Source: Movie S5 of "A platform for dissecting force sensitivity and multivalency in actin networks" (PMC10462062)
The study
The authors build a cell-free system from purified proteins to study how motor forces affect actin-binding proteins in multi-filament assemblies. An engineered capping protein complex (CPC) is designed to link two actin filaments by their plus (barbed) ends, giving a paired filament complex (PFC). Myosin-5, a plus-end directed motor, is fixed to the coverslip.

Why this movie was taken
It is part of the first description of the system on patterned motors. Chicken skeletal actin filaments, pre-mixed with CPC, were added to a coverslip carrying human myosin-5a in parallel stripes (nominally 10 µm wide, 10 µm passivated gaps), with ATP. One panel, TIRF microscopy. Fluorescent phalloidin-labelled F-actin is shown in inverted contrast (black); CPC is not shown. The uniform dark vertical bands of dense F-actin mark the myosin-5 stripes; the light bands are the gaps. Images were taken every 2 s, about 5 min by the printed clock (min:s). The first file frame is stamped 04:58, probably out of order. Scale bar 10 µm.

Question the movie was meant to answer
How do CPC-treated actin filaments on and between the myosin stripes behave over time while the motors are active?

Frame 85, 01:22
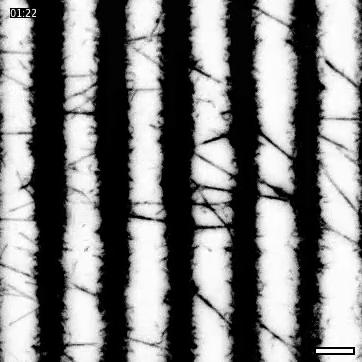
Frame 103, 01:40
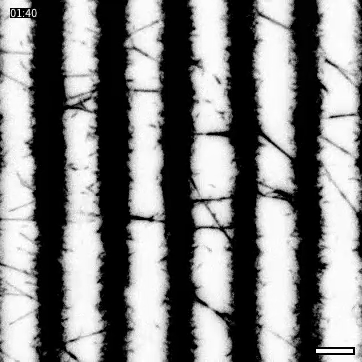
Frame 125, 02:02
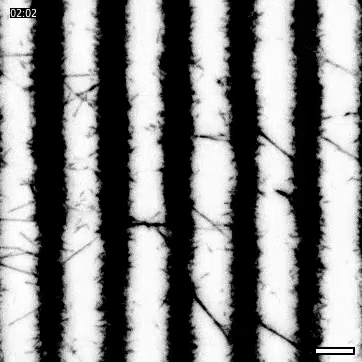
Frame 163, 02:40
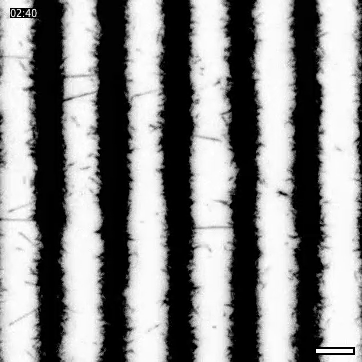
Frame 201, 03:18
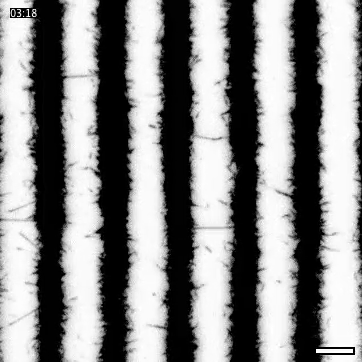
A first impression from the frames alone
One site bridges again and again for more than three minutes. Seen: spans or partial spans recur within about 1-1.5 µm of the same line at 01:22, 01:40, 01:56, 02:04-02:14, 02:30-02:40, briefly near 03:04, densely for one sampled time at 03:22, then at 04:20-04:56. The notes treated these as separate captures and losses. The single dense appearance at 03:22 is much faster than assembly by typical myosin-5 gliding should allow. Inference: the site may hold a lasting tether that moves in and out of the TIRF field, or two edges carrying unusually long projecting filaments that keep rejoining. Many apparent ruptures and repairs could then be one object changing height, which would bias bridge lifetimes measured from this movie.

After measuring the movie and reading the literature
One actin bridge blinks on and off repeatedly
At one spot between two motor stripes an actin bridge disappears and comes back six or seven times in three minutes, and the first four returns may be a single filament still rooted on the left whose other end leaves view and returns.

In this assay actin filaments lie on stripes of myosin-5 and some cross the motor-free gaps. The first reader noticed one crossing that came and went. It did. The line carried a bridge from the start until 01:56, then blinked: full spans in frames 129, 137-139, 149-153, 163-165, 205 and 245, and on and off from 259, with little or no bridge in most frames between. It returned seven times after frame 121, while 15 of 17 other lines made one entry and the other two made two and three. Across ten threshold settings the site gave six or seven and the best other line two to five. Focus, reference spans and frame order do not explain it. This is one site in one movie, chosen after looking.

What returns was not directly tested; depth, filament identity and CPC position are not in this movie. For the first four appearances the left end stays within 0.75 px while the right end shifts about 0.9 µm over 36 s, but with only four episodes such a steady order has a chance of 0.08. Images flanking these appearances show a left piece in 5 of 8 and a right piece in 0 of 8; other off images show a left piece in 13 of 51, so left stubs alone are ordinary, and the excess is modest (p 0.002-0.05 by setting). Three of the eight show neither. I judge one left-rooted filament, its far part leaving the surface or losing contact, the best reading at about 55% for those four appearances. A filament nearly as long as the gap could wander by micrometres within seconds (estimate), and no crowding agent is listed.

The later returns look mixed. The 205 line is displaced, 187 and 237 show left pieces, 247 a right piece, and from 259 pieces come from both edges. One object for the whole period is not supported.

The paper describes protruding filaments and rupture but not bridges that return, and its main figure samples every 60 s. Because rupture is scored at the final bridging frame on star and Y networks, a blink would not shorten a lifetime; an unrelated later filament could lengthen one. Only 3 of 18 late lines returned at all, so any bias looks small here. Related work keeps filaments near the surface with methylcellulose. The result is a real but single oddity and a caution for counting lifetimes by first disappearance.

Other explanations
1. One taut two-ended tether changing height as a whole (the reader's first inference): about 20% for frames 129-165. For: same line; whole spans come and go within 2 s; at 261-285 the middle is pale and both ends dark. Against, for the early returns: flanking partials are left-only (5 of 8, right 0 of 8) and at 125 and 147 the left piece is steep or curved. Untested: height.

2. Different filaments caught in turn at a place with protruding filaments on both edges: about 25% for frames 129-165, about 60% for the later returns. For: 205 lies elsewhere (left 97.9, right 94.2 px); partials at 187 and 237 come from the left, at 247 from the right; from 259 pieces come from both edges; left stubs are present in 13 of 51 other off frames. Against, for the early four: nearly fixed left end with right-end drift across the blanks, itself only suggestive (0.08).

3. Splice, focus or compression: under 3%. Frame 205 matches its neighbours and reference spans stay steady. Compression ghosts exist, so faint off-frame residues are not used.

4. Chance clustering of returns on one line: not excluded by a formal test, but 6-7 returns against at most 2-5 elsewhere in ten settings.

Assembly in 2 s by myosin-5 gliding is unlikely at usual speeds (established knowledge); swinging or landing of an existing filament needs no gliding.

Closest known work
PMC10462062 (source, opened): nearest. It reports protruding filaments that are pulled in or released, and bridges that break; left over is a bridge that returns at the same place 6-7 times.
PMC12802541 (opened, passages): actin between formin stripes in TIRF, kept near the coverslip with 0.6% methylcellulose, bundles moving by thermal motion. Same geometry and concern; differs in motor and anchoring, and no returning bridge in the passages read.
PMC3413815 (opened, passages): review of patterned HMM motility, with filaments escaping into solution; no returning bridge in passages read.
PMC12056559 (title and opening only): simulated pinned filaments on motor patches that fluctuate, rotate or beat; no gap bridging in the opening.
Searches returned no paper on repeated bridging by one filament.

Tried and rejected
Random-placement clustering of onsets (11 against about 3.9, 0 of 5,000 draws): too lenient, since lines hovering at threshold also cluster, so no p is claimed. Plain episode counts: the site is not the maximum (gap 4 y 133-145 up to 16-18); replaced by hysteresis. Residual in off frames: row 95 reaches z about 2.9 but other rows rank higher; not used. Frame-level drift rho -0.95: replaced by the episode-level chance of 0.08. The fit at frame 127 was unusable. The S6 re-entry map is not comparable.

